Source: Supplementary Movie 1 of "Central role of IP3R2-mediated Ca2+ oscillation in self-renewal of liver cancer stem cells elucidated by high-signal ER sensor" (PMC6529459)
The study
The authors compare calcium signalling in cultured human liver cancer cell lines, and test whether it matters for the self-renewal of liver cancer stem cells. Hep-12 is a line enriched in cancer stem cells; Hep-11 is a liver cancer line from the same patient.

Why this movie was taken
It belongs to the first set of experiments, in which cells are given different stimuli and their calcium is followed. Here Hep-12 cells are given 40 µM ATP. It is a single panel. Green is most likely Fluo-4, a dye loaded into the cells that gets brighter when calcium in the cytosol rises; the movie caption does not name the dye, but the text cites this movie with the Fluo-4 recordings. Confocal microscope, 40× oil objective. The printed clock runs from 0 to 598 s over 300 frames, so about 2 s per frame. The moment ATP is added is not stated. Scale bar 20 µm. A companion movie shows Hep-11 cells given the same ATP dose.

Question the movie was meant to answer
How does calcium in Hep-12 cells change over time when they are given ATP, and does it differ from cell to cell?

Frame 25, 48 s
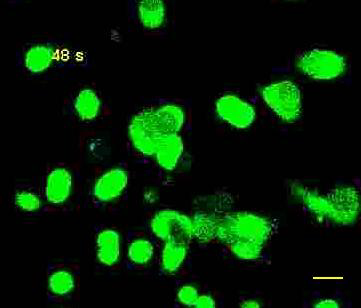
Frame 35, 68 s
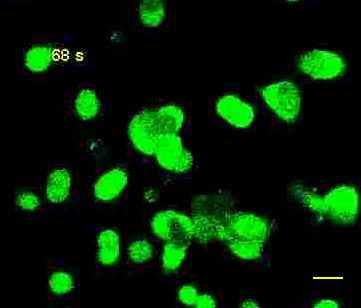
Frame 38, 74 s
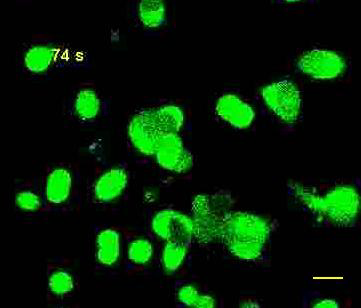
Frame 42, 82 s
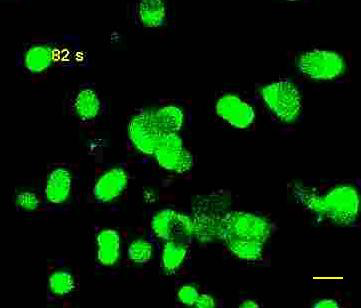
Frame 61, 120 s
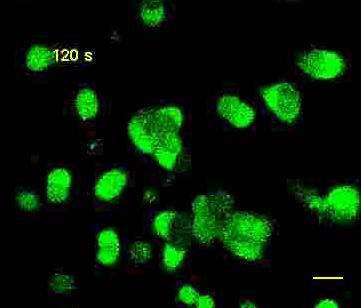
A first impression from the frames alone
Crescent cells wrapped around round bodies resemble cell-in-cell structures. Seen: the angular body has a bright crescent plus a thin rim nearly surrounding a round interior. The interior brightened about 2 s after the crescent in the surge and later flashes alone (306, 396, 584 s) while the crescent stays level. In the lower cluster an arc and rim light around an interior that stays dark even when the rim is very bright (170, 490-494, 546 s). Established: in carcinoma cells, entosis gives a crescent-shaped host around a rounded live cell or large vacuole. Inference: these may be two stages, a live inner cell and an emptied vacuole. If so, an enclosed cell still oscillates, and how ATP or another signal reaches it is an open question. Simple overlap in a thick optical section could look the same.

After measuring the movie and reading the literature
Crescent neighbour and hollow cell, enclosure not shown
Two liver cancer cell groups that look like cells inside cells come apart, by their calcium timing, into a round cell flanked by a crescent-shaped neighbour and, in the other place, a single oscillating cell whose edge runs round a dim, weakly responding hollow; neither shows a live cell fully enclosed in another.

The question of enclosure cannot be settled here: the movie has one optical plane and no membrane or nuclear stain. What can be tested is which parts share a calcium signal, because cells that light at different times draw their own borders.

In the single angular upper-right figure, the first reader was right that crescent and interior are separate. The interior flashed 11 times after 240 s, and the crescent did not follow in any of them. It is a second live cell of ordinary size, not the crescent cell's nucleus. Against my reading, a rim on the far side does light in frames 23-24, before the interior. Later it is found in only 1 of 10 quiet intervals, barely, while the crescent side is bright in all ten. The 2 s delay is shared by 11 of 30 sampled places. Pressing together or overlap is the best explanation; a thin covering sheet remains possible.

In the single lower figure, the arc and the thin closed ring belong to the same signal. Their neighbours, the left crescent and bottom cap, keep their own timing and end at the ring. The ring is clear in the average of ten flashes. Flash by flash the test is weaker: 8 of 10 exceed all 51 quiet times, and two do not. Other flashing bodies give filled discs. The first reader's 'dark' interior is dim rather than empty. It rises 2.3-fold in the surge, against 6.2-fold for the arc, and drifts with all three surrounding cells. That fits haze over a hollow, but a weakly responding body is not excluded. A vacuole is favoured, and its origin is untested.

The Hep-11 movie has one loosely similar cluster, but its cavity brightens strongly. It shows that ring-like figures are not confined to Hep-12 and no more than that.

The source paper does not discuss these shapes in the passages searched. Its ATP figures plot traces and statistics. Supplementary Figure 2b, without comment, shows one Hep-12 crescent cell beside a round cell with a large ER-free, dye-poor hollow, which supports ordinary contact and a hollow cell.

Entosis is reported in other liver cancer lines, and calcium oscillations in entotic MCF7 pairs, lost on full enclosure. An enclosed cell that kept oscillating would be of interest, but these two figures do not show one. A z-stack with a membrane stain would decide.

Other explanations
A) Live inner cell enclosed by the upper-right crescent. For: crescent, rim in frames 23-24. Against: right rim in only 1 of 10 later quiet intervals. PMC10190626 reports spontaneous oscillations lost after complete enclosure, though ATP-driven ones need not be. About 20%.
b) Upper-right interior is the crescent cell's nucleus. Against: 11 of 11 flashes with no crescent change. Under 3%.
c) Lower interior is the ring cell's nucleus. For: weak correlation 0.37 with the arc. Against: +12 against +34 to +200, while nuclear dye normally follows cytosol. About 5%.
d) Lower interior is a dead or weakly responding engulfed or overlapped cell. For: dim fluorescence of about 30 at rest that falls far less than the arc's between flashes. Against: it drifts equally with all three surrounding cells, as haze would. I earlier called it nearly static; the surge rise of 2.3-fold shows that it is not, so this argument is weaker. About 25%.
e) Gap bounded by several cells. Against: the ring shares the arc's flashes, not the neighbours'. About 8%.
f) Compression or saturation artefact. Lower ring about 3%: it recurs after the saturated surge, and other cells give discs. Upper-right two-frame rim about 15%.

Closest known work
Nearest: PMC10190626 (opened, passages). Ca2+ oscillations in MCF7 entotic pairs, in engulfing and invading cells alike, mainly during engulfment and lost in complete cell-in-cell structures. Same: calcium in touching carcinoma pairs of crescent and round shape. Differs: suspension, spontaneous signals at 3-5 min intervals, enclosure shown. Left as new: only that, in one ATP-treated Hep-12 pair, a round cell oscillates while a crescent neighbour stays on a plateau; with enclosure unproven this is ordinary cell-to-cell difference.
PMC10787830 (opened, passages): entosis in Hep3B, Huh7, Huh6 and HepG2, 6-14% after detachment; crescent host nucleus and large vacuole shown by confocal and electron microscopy. No calcium in the passages read.
PMC8534218 (opened, passages): review of look-alike cell-in-cell types.
Not opened, search openings only: PMC10142215 (methuosis vacuoles in hepatocarcinoma cells) and PMC7247839 (cell-in-cell in liver).

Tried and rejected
Upper-right interior as nucleus (11 of 11 flashes independent). The 2 s delay as evidence of enclosure (11 of 30 ROIs are as late). Left crescent of the lower cluster as host of the dark interior. Lasting rim round the upper-right body (1 of 10 quiet intervals; also absent in averages). Lower interior as a strictly static body: withdrawn, since it rises 2.3-fold in the surge and drifts with its neighbours. Ring proven flash by flash: narrowed to 8 of 10, because 6 of 51 quiet times reach 72% coverage. Two stages of one process: no transition seen.

